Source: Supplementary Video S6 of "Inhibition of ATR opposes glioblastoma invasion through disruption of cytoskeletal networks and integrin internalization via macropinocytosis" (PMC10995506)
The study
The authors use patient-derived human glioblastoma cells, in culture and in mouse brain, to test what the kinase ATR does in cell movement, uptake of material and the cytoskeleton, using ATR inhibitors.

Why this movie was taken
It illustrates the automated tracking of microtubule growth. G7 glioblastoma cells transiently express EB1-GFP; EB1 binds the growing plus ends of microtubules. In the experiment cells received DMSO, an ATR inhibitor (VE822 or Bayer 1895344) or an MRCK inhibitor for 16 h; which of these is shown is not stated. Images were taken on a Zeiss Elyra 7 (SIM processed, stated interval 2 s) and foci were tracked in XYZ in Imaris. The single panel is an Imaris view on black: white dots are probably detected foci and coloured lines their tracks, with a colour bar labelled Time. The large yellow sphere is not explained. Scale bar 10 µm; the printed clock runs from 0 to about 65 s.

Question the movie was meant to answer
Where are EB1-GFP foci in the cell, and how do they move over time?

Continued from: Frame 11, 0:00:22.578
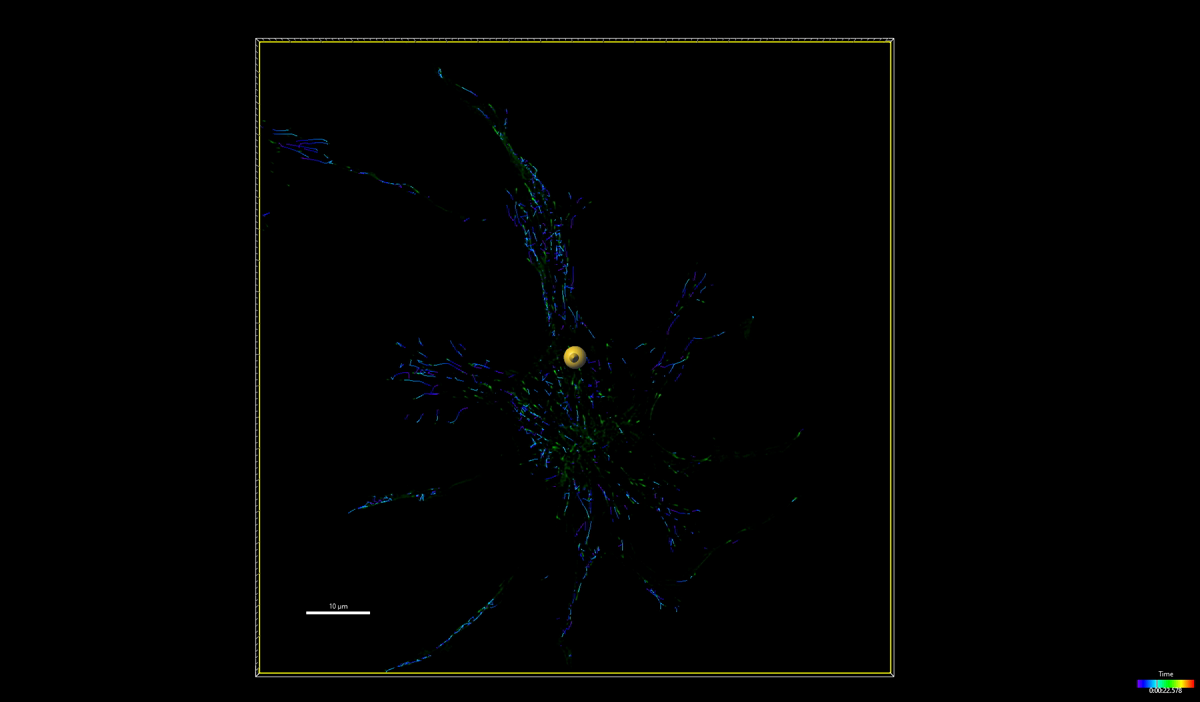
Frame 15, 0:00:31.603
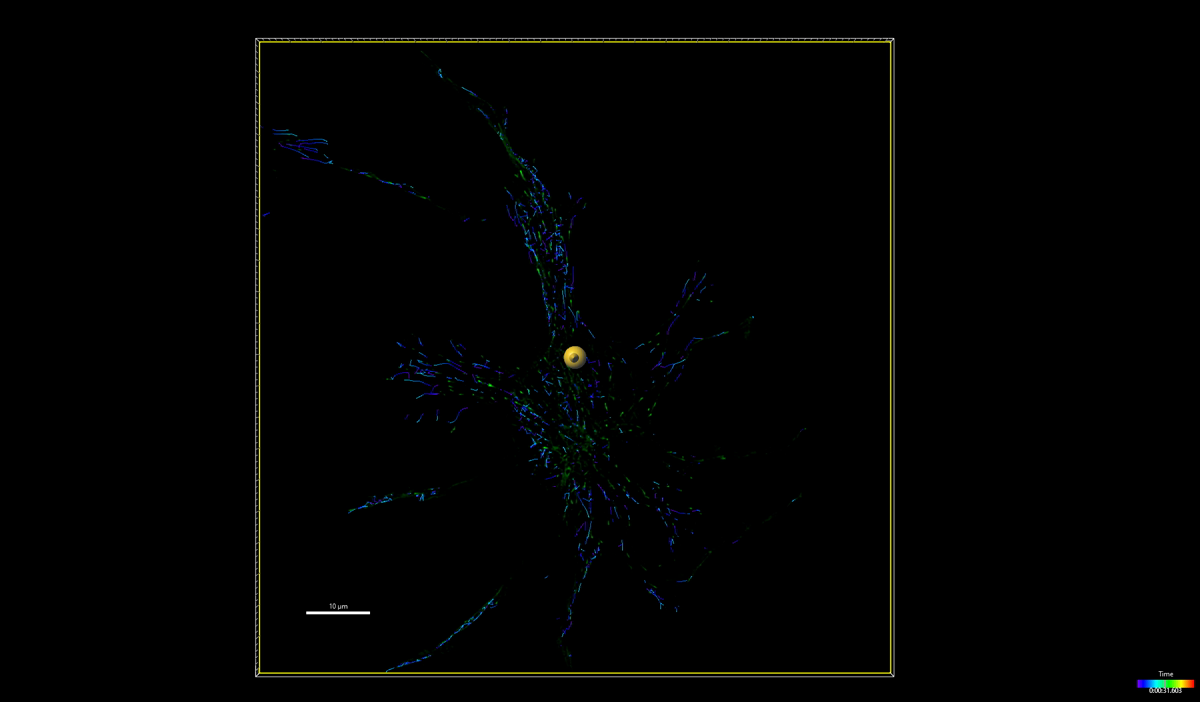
Microtubules keep growing outward from the cell body, and the EB1-GFP comets themselves now show it. On the body's fork-facing side, closely packed streaks give way to separate comets spaced out toward the fork's base. Comets followed around the dense lower-middle region over this interval in the untracked recording of the same cell nearly all move away from it (about 95%, median 0.28 µm/s), so the radial array persists. Along the upper long process below the fork, the brightest comet shifts outward by roughly 2–3 µm in 9 s (about 0.3 µm/s), so growth has not slowed overall.

At the thick process's tip, faint EB1 signal extends about 4 µm beyond the last drawn track, stepping outward as an end growing along the thin outer part of that process would. A comet also appears just past the tracks at the fork's upper tip, so its stall was probably temporary.

The tracks use only the early part of the time bar. Tracking therefore probably covered only about the first 20 s, which would explain the lost markers.

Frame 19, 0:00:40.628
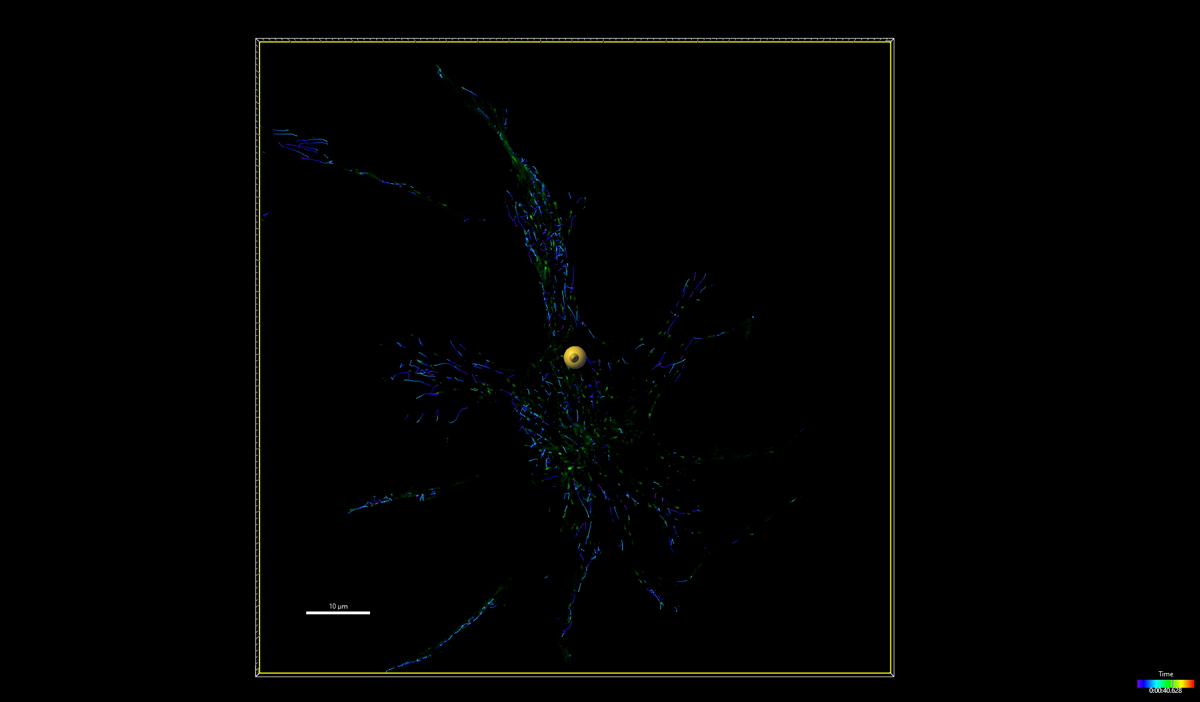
Microtubules keep growing along established routes, and one end can now be followed clearly in the thin process that tapers from the remote upper-left fan toward the main cell. Its EB1-GFP comet moves steadily toward the main cell by about 3.3 µm in 9 s, or nearly 0.4 µm/s. That matches the earlier inward rates in the fan. In the untracked recording of the same cell this process ends in a blunt tip several micrometres short of the thick process, so it is almost certainly a neighbour's plus-end-out protrusion and not a bridge between the two cells.

Some growth ends at the periphery. The faint EB1 signal that reached beyond the thick process's tracks is lost, so that growth episode was probably short-lived. The bright comet in the upper long process below the fork also fades, which catastrophe, pausing or a drift out of focus could explain, but a dimmer comet ahead of it advances a further 3 µm or so, so growth in that process continues.

In the body, EB1 stays concentrated in the lower middle while individual streaks change and move outward, as expected if new growth keeps replacing ends that leave or stop.

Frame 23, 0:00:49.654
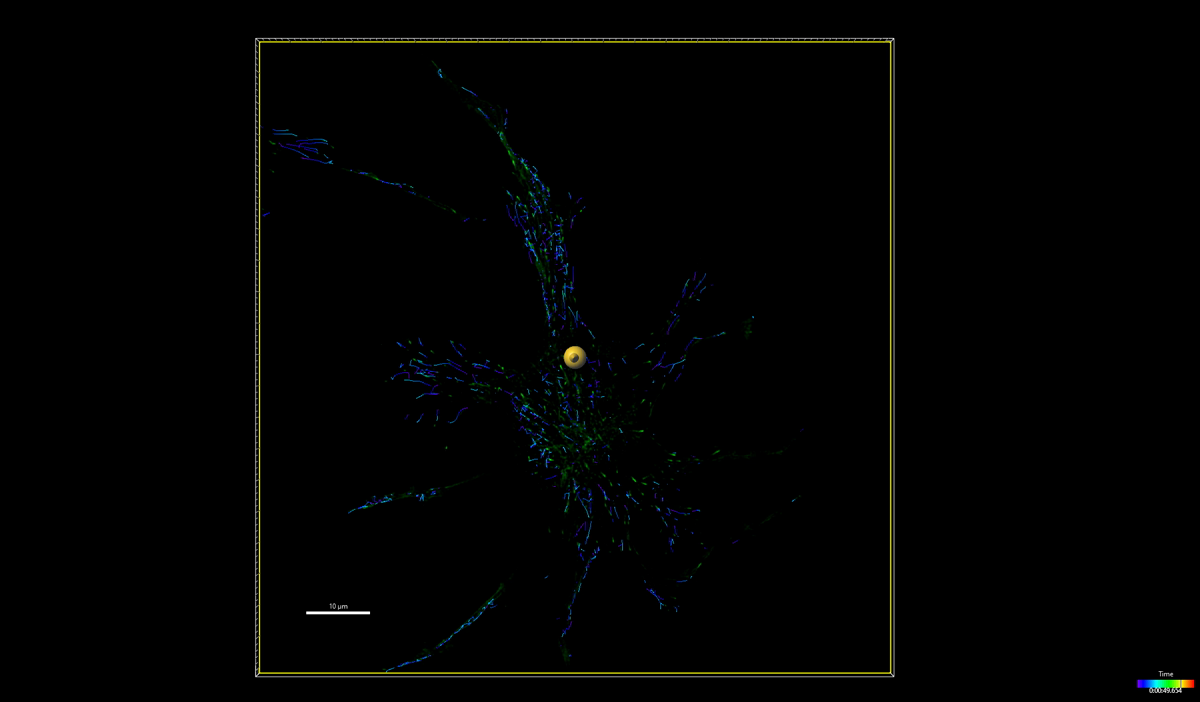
Growing microtubules keep feeding the long processes. At the base of the upper long process below the fork, several bright, elongated comets now line up along its axis where EB1-GFP had looked faint. In the untracked recording of the same cell, comets were present at this base throughout, and brightness on this side of the cell dips and recovers for comets and diffuse EB1-GFP together. The process was therefore never empty, and the brighter row is continued entry seen under better focus or imaging conditions at least as much as a burst.

The neighbour's fan also shows EB1 at its far margin, where ends growing in from an unseen cell body would appear. In its thin process, the same leading comet advances only about 2 µm in 9 s (roughly 0.2 µm/s, half its earlier rate) and lingers partway, so growth is slowing as it nears the blunt tip.

In the body, the brightest lower-middle streaks give way to finer, scattered ones, while many comets persist around them. That fits turnover among individual growing ends; bleaching is unlikely, because overall EB1-GFP brightness does not fall.

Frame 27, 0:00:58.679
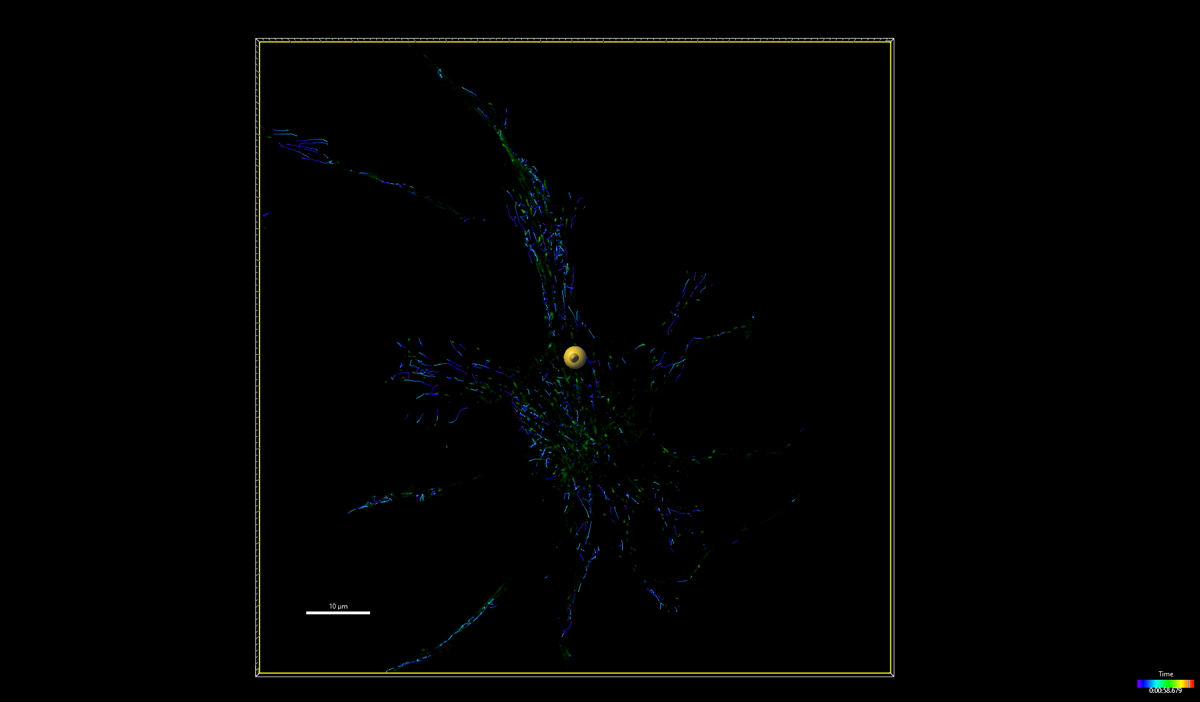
Microtubule ends keep entering narrow processes, so growth there is renewed rather than finished. In the fork's lower arm, several EB1-GFP comets now form a row reaching the end of its drawn track and the faint signal beyond. Fresh comets also occupy the base of the upper long process below the fork. Sequential growth along established routes is the likeliest cause, although focus changes could contribute.

At the thick process's tip, faint EB1 again extends about 4–5 µm past the last track, so this outermost stretch remains available to growing ends.

In the neighbour's thin process, the leading comet creeps toward the main cell by only about 1.5 µm in 9 s (less than 0.2 µm/s), almost stops and weakens where the process ends. That is what a plus end reaching the tip should do: in other systems EB cap size falls with growth rate, so a slowing end dims before it pauses or undergoes catastrophe, though focus drift could add to it. The body stays densely active, with comets still moving out from its lower middle.

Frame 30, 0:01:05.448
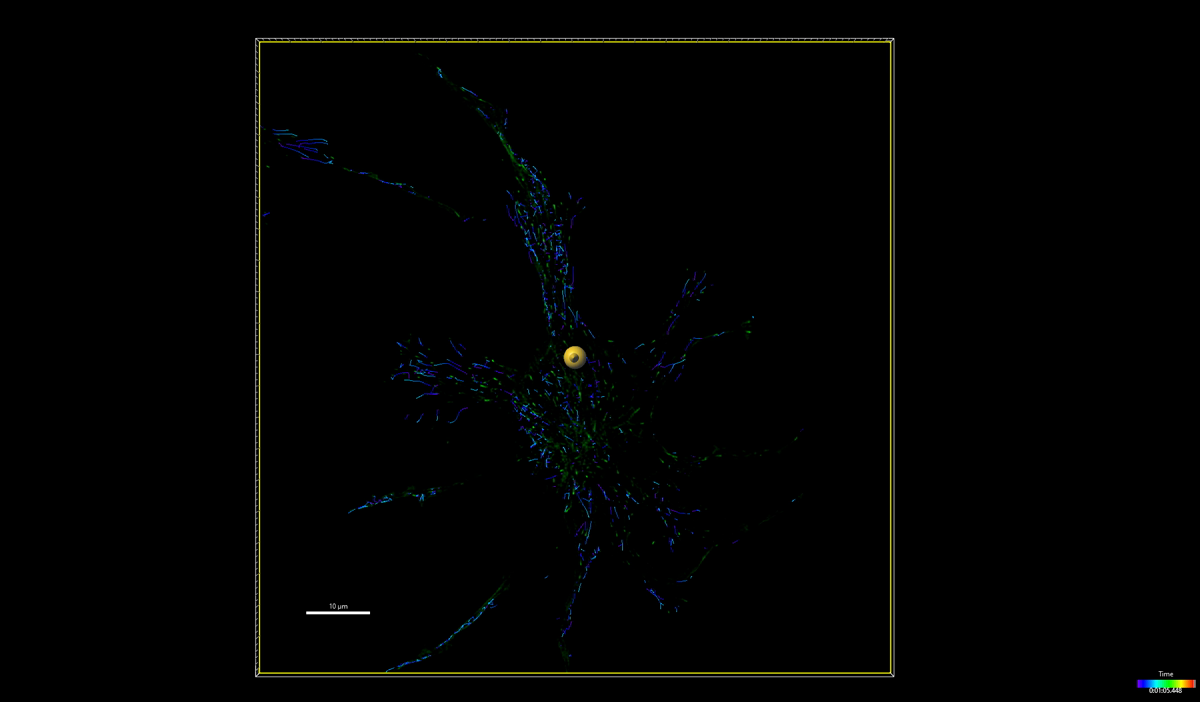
Microtubules keep growing outward to the very end of the movie. In the fork's lower arm, the row of EB1-GFP comets has thinned along the shaft while bright foci now sit in the knob at its tip, as expected if the row reached the end. Separate comets also occupy the base of the left-hand fan, and the bright signal at the base of the upper long process brightens briefly, then spreads outward and dims, probably another short burst of entry.

In the neighbour's thin process, a distinct comet is again bright near the tip; it is probably a following end arriving where the leading one had faded. At the thick process's tip, the outermost faint EB1 is lost, leaving signal about 2 µm nearer the cell, as expected when an end stops growing rather than by backward movement of a comet.

Over 65 s, individual growing ends turn over while the cell's layout persists: a dense centre in the lower body, radial outward growth from it through the body and into the protrusions, and repeatedly reused routes. With no comparison cell, none of this reveals an inhibitor effect.

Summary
This glioblastoma cell keeps its microtubule network growing outward from one centre while individual ends turn over. EB1 is known to bind the cap of newly added tubulin, so each EB1-GFP comet probably marks one elongating plus end; stable and shrinking polymer is unseen.

From 0 to 18 s, foci fill the body and line the processes. Those in the fork-like pair of protrusions advance outward at about 0.2–0.5 µm/s, while ends near the upper tip slow at 16–18 s. In the remote upper-left fan, foci instead travel toward the main cell; that process ends in a blunt tip short of this cell, so it almost certainly belongs to a neighbour. Foci markers are absent from 23 s, but comets remain and show the body clearly: about nine in ten of those 5–15 µm from the dense lower-middle region move away from it. One comet crosses the neighbour's thin process at nearly 0.4 µm/s at 32–41 s, then slows and fades at its tip by 59 s. At 65 s the layout is much as it began. Growth along established routes would renew the tracks that carry cargo and support long protrusions.

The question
The movie largely answers this. EB1 foci occupy the body, the thick process, the fans and the thin processes, often to their tips (0, 7 and 18 s), and unmarked comets persist there at 41 and 65 s. They move radially outward from the lower middle of the body into the protrusions, plus ends leading. In the untracked recording of the same cell (Supplementary Video S5), comets followed for at least 7 s have a median speed of about 0.25 µm/s, and outward movement predominates in every interval. The drawn markers are a less complete record: they cover only about the first 20 s, undercount ends, and flicker in the long processes below the fork as diffuse EB1-GFP there dims and recovers, so lifetimes should not be read from them. With treatment unstated and no comparison cell, the movie shows no drug effect.

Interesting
First, growth slows near protrusion tips. In the fork's upper arm, comets average about 0.17 µm/s within 2 µm of the tip against 0.26 µm/s further back; the left-hand fan shows the same (0.12 against 0.2–0.25 µm/s), and one comet in the neighbour's process drops from nearly 0.4 to below 0.2 µm/s. Local resistance or cortical capture could cause this. Confidence is moderate, in one recording of one cell. Test: image faster with a membrane marker and compare comet speed with distance from the edge.

Second, entry into processes may be uneven. The base of the fork's upper arm holds no comets for several seconds and then receives new ones (14–16 s onward), a gap also present in the untracked recording. The apparent emptying of the long processes below is mostly an imaging fluctuation. Confidence in burst-like entry is low. Test: image thin volumes rapidly with a tubulin label and test whether entries cluster more than chance.

Third, the radial array converges on the lower body, about 13 µm from the sphere, where two persistently bright EB1 spots about 5 µm apart sit beside the nucleus. A centrosome, perhaps duplicated, is the likely source, with the Golgi as an alternative. I am confident of the radial pattern, but not of the organelle. Test: label pericentrin and a Golgi marker, then map new comets after nocodazole washout.

